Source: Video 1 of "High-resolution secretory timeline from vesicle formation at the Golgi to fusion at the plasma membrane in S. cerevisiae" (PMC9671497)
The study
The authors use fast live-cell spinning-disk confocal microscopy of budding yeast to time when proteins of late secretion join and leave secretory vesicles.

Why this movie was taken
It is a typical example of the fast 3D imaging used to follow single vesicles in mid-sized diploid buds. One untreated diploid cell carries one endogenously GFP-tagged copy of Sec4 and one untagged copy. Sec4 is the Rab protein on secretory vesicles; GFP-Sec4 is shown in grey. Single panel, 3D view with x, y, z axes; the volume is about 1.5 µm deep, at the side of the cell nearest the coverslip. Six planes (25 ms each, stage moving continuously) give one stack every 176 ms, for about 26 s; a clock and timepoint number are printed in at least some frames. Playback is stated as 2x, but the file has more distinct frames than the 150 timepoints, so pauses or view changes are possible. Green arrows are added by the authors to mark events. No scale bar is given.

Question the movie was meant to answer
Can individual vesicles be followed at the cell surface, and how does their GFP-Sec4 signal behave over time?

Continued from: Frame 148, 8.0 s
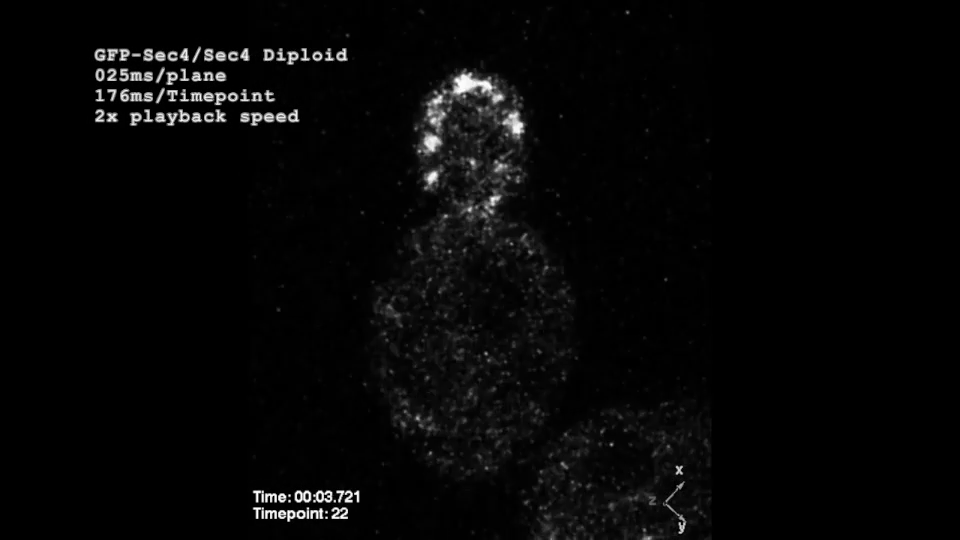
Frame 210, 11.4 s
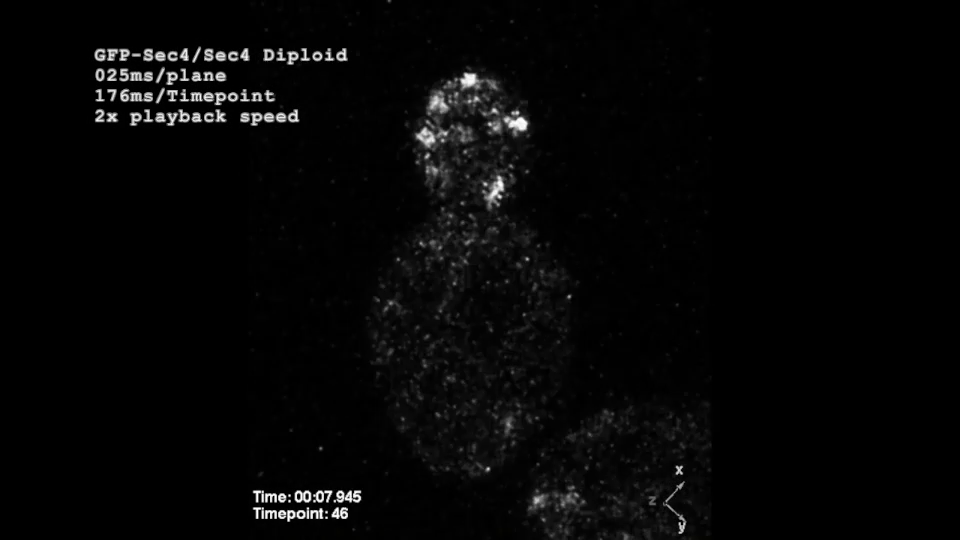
The bud's delivery sites are now holding vesicles for seconds while vesicles keep being exchanged around them. From 3.7 to 7.9 s on the clock, GFP-Sec4 stays concentrated at the apex and at one flank site, though that site dims near 5.8 s before brightening again. This fits tethering with local turnover, but a persistent patch may contain successive vesicles.

On the opposite flank, two clusters coexist. Near 6.4 to 7.1 s the one nearer the neck breaks into weaker pieces while its neighbour is at its brightest, but signal returns at the same place by 7.4 s. That site is therefore reoccupied rather than lost; vesicles may have shuttled between the two clusters, or new ones may have arrived.

A neck cluster lingers for the whole interval, is brightest near 4.1 and 6.7 s, then shifts and spreads slightly budward by 7.9 s. This is probably paused cargo moving on, although replacement by other vesicles is possible.

The mother holds a spot at its side cortex from about 4.2 to 5.8 s, away from any growth site, perhaps a late Golgi element. The neighbour briefly gathers Sec4 on its side facing the mother, near 7.2 to 7.6 s; the earlier patch at its far edge is absent, so this is a different place.

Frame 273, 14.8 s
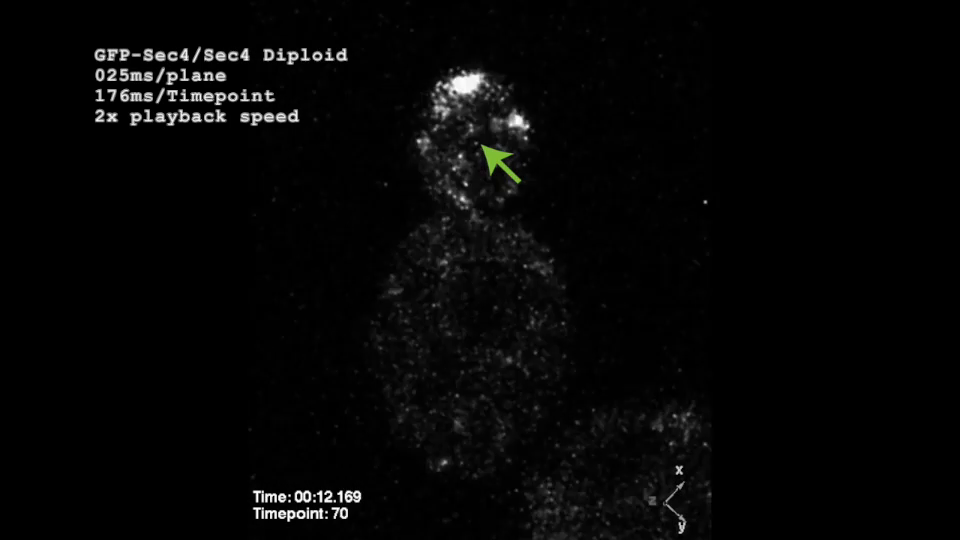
The mother visibly delivers cargo to the bud, and the bud concentrates vesicles at its apex. A GFP-Sec4 cluster in the mother's cytoplasm moves to the neck between 8.1 and 8.8 s on the clock and lingers there until about 9.5 s, as expected for transport along actin cables followed by a pause. The previous neck cluster has spread by 8.6 s.

In mid-bud, a spot appears near 8.0 s and then stays almost fixed; the authors' arrow points to it from 9.0 s. A second spot joins it by 8.8 s but travels on to the apex by about 10.4 s, so the pair separates into one held and one mobile structure. The held spot drops to roughly half brightness near 10.5 s, perhaps because one of two overlapping vesicles fused or left, but signal remains at 12.2 s. Because the slice includes the coverslip-side surface, it is probably tethered to membrane seen face-on. Another spot settles nearer the neck from 10.6 s and also stays put.

The apex brightens by about half relative to the mother between 8 and 12 s, with the moving spot one contributor. One flank cluster dims sharply after 10.8 s while the opposite one persists, so turnover differs between sites. The neighbour's far edge gathers Sec4 again by 12.2 s.

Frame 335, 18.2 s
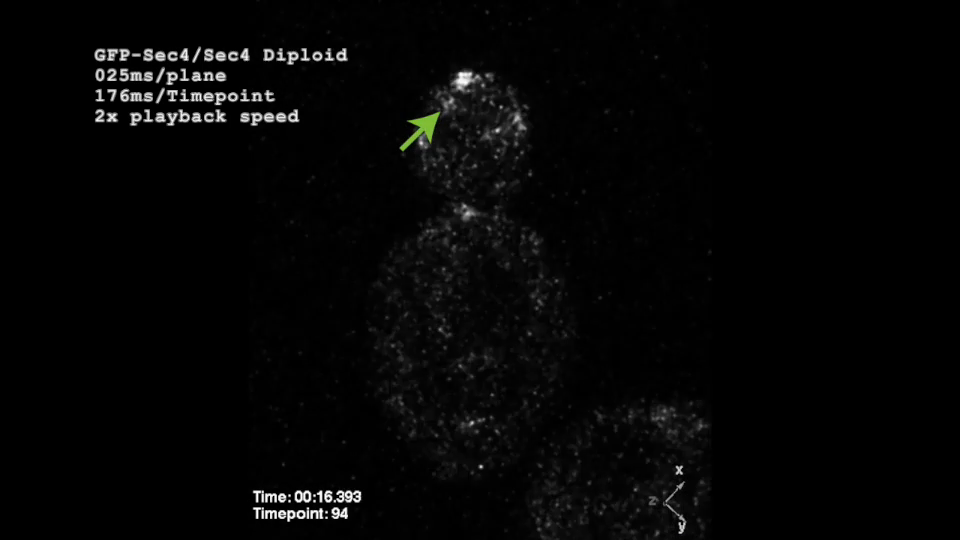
The bud is now losing Sec4 faster than it gains it, and two stationary spots end their lives. The authors' first arrow still marks a mid-bud GFP-Sec4 spot, held in place until it fades between about 13.2 and 13.9 s on the clock, roughly 6 s after it first appeared. A second spot nearer the neck, held since 10.6 s, is gone by about 15.4 s. Each fits a vesicle tethered to the coverslip-side membrane and then fusing with Sec4 release, though leaving the thin slice is not excluded.

The flank clusters weaken steeply after 13 s. The apical patch also shrinks and dims by about a third relative to the mother, so bleaching alone does not explain it. On the shoulder between apex and flank, a crowded cluster dims near 14 s and leaves one steady spot, marked by a new arrow at 15.9 s and still present at 16.4 s.

On the mother's side of the neck, Sec4 signal builds from about 13.9 s and is compact by 16.4 s, probably cargo queuing to enter the bud. Near the mother's far pole, a bright body wanders for more than 4 s, vanishing briefly near 14 s, without heading for the bud; it is perhaps a late Golgi element. The neighbour's far-edge patch comes and goes.

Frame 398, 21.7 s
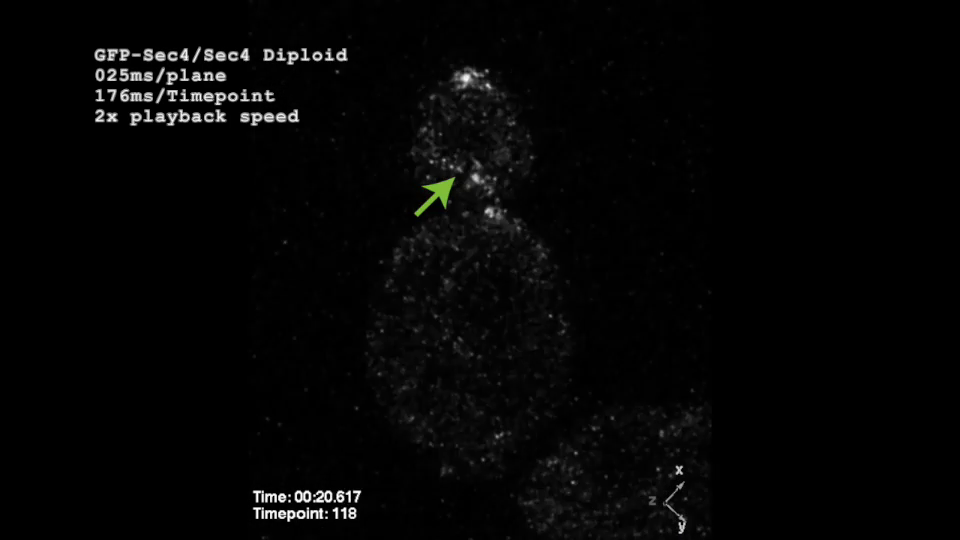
The mother is now delivering groups of vesicles to the bud while another held spot ends. The Sec4 cluster on the mother's side of the neck is brightest near 17.3 s on the clock and then shrinks. By 18.2 to 18.3 s signal is strung through the neck toward one bud flank, and a small spot remains on the bud side from 18.5 to 19.2 s. Some of this cargo has therefore probably come through, although part of the flank signal was there before the neck cluster shrank. A second cluster forms on the mother's shoulder by 18.9 s, moves toward the neck from 19.7 s and sits at it by 20.6 s, as expected for directed transport along actin cables.

At the second arrow, the shoulder spot holds its place, dims from about 18.2 s and is gone by about 19.5 s, some 5 s after it could first be resolved alone. This fits tethering followed by fusion or departure.

Two new spots settle near the neck end of the bud. One appears at about 18.0 s and shifts slightly; the other brightens from 19.4 to 20.1 s and then halves as the third arrow appears beside it, so vesicles are also held away from the apex.

The apex brightens briefly near 17.5 to 18.5 s before dimming, so its earlier decline was not steady depletion or bleaching alone.

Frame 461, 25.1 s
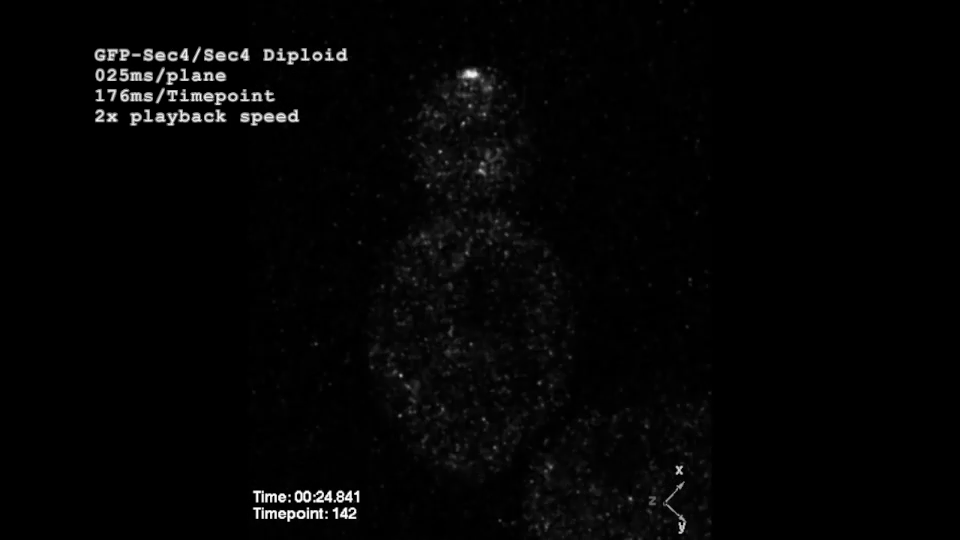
The bud is now holding vesicles just past the neck, and the arrowed one reaches its end. Its GFP-Sec4 spot stays in place from 20.6 s on the clock. It flickers in single stacks but never fully disappears when neighbouring stacks are combined, until 24.5 s; it is lost by 24.8 s, and the arrow has been removed by 24.7 s. With its appearance near 19.4 s, that is about 5 s at one site and a loss within roughly half a second, as expected for a vesicle held by exocyst until fusion and Sec4 release. Departure from the slice or an unseen replacement is not excluded. A brighter neighbour, held almost in place over the same seconds, is still present but dimmer at 24.8 s, so adjacent vesicles differ in timing.

The cluster at the neck sits there until about 21.1 s, lies slightly budward at 21.3 to 21.5 s and is then gone, which makes entry into the bud likely. A further accumulation brightens on the mother's shoulder from 21.5 to 22.6 s but fades without a visible crossing.

The apex stays loaded as one compact patch and falls only slowly relative to the mother, so delivery or retention there continues.

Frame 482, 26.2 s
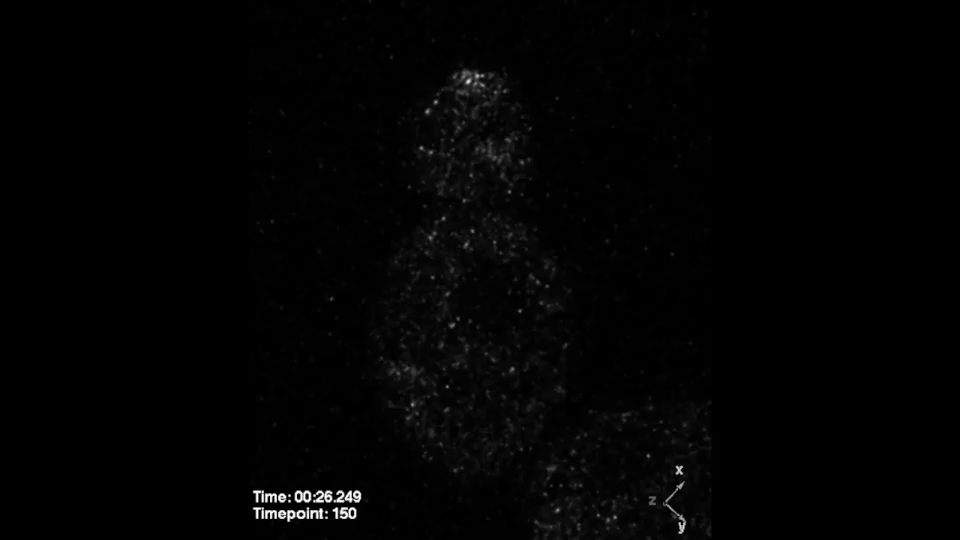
The bud keeps its apical delivery site loaded to the end of the recording, while the vesicles there keep rearranging. Its GFP-Sec4 patch is compact at 24.8 s on the clock, broadens by 25.2 s, tightens near 25.4 to 25.5 s and ends as a looser cap, consistent with jostling and exchange.

The arrowed site just past the neck stays empty for the rest of the recording, about 1.5 s, so its vesicle did not simply flicker. That supports a real end to its stay, by fusion or by leaving the slice. The brighter neighbour fades from its own place by 25.2 s, while weak signal appears a little further toward the apex, thins near 25.7 s and is a diffuse cluster again from 25.9 to 26.2 s. This neighbour may have moved apically rather than fused, or other vesicles may have gathered there.

The mother's dim region persists, supporting a Sec4-excluding organelle, and no new cluster builds at the neck. Single-frame bright specks, some outside cells, are probably noise.

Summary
Budding yeast grows its bud by sending secretory vesicles from the mother through the neck. From other work, Sec4-GTP recruits Myo2 for transport and the exocyst for tethering (PMC9934678), then Sec4 leaves around fusion. Until about 4.6 s of video one timepoint is only being rotated. It shows GFP-Sec4 concentrated at the bud apex and flanks, with a dimmer bud centre and a sparse mother.

During live recording (clock times), the bud kept this polarity while individual clusters changed within seconds. The mother sent at least one visible group of vesicles to the neck (8.1–8.8 s), and probably two more (about 17.3–18.5 and 19.7–21.5 s). The apex gained signal from 8 to 12 s, partly from a spot that moved there across mid-bud, then lost it until about 16 s and stayed loaded to 26.2 s. Mean signal fell by about half in the mother, as bleaching would do, but by about three quarters in the bud. The bud therefore probably also lost Sec4 through fusion, release or vesicles leaving the slice.

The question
Yes, for sparse vesicles or very small groups at the bud surface. Four GFP-Sec4 spots can be followed nearly in place from first being resolved to loss: the first arrowed mid-bud spot (about 8.0–13.9 s on the clock), an unmarked one nearer the neck (10.6–15.4 s), the shoulder spot (resolved alone from about 14.3 s, gone by 19.5 s) and the spot near the neck (19.4–24.7 s). Each stays about 5–6 s, flickers, and then drops to the local background, as expected if Sec4 leaves around fusion. A similar stay of 5–6 s is seen in the study's companion movie of a tethering and fusion event. Two of these spots first halved in brightness, so they may have begun as two vesicles. Limits remain: vesicles can leave the thin slice, one can replace another, and without a fusion marker loss is not proof of fusion. Crowded apical and flank vesicles cannot be followed individually.

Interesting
1. Cargo reaches the neck in groups. One cluster travels from the mother's cytoplasm to the neck in under a second (8.1–8.8 s on the clock), and others build there before signal appears on the bud side. Entry may come in bursts, limited by cable access or Golgi output. Confidence is high for the first approach, moderate for crossing, low for bursts. Image the whole neck with Myo2, Abp140 and Sec7 markers, and count crossings.

2. Two spots met in mid-bud, but one stayed for seconds while the other moved to the apex (8.8–10.4 s). The held one may have been tethered by exocyst, the mobile one still on a cable. Confidence is high for the different motions, low for the cause. Co-image exocyst (Exo84 or Sec3) and Myo2, and test exocyst mutants.

3. The neighbour gathers Sec4 repeatedly at its far edge (0–2, 12–13 and 14–17 s) and briefly on its mother-facing side (about 7.4 s). The far edge could be an unstable or partly imaged growth site; late Golgi elements entering the slice could explain either place. Confidence is low. Image the full cell with a Cdc42-GTP reporter and Sec7.

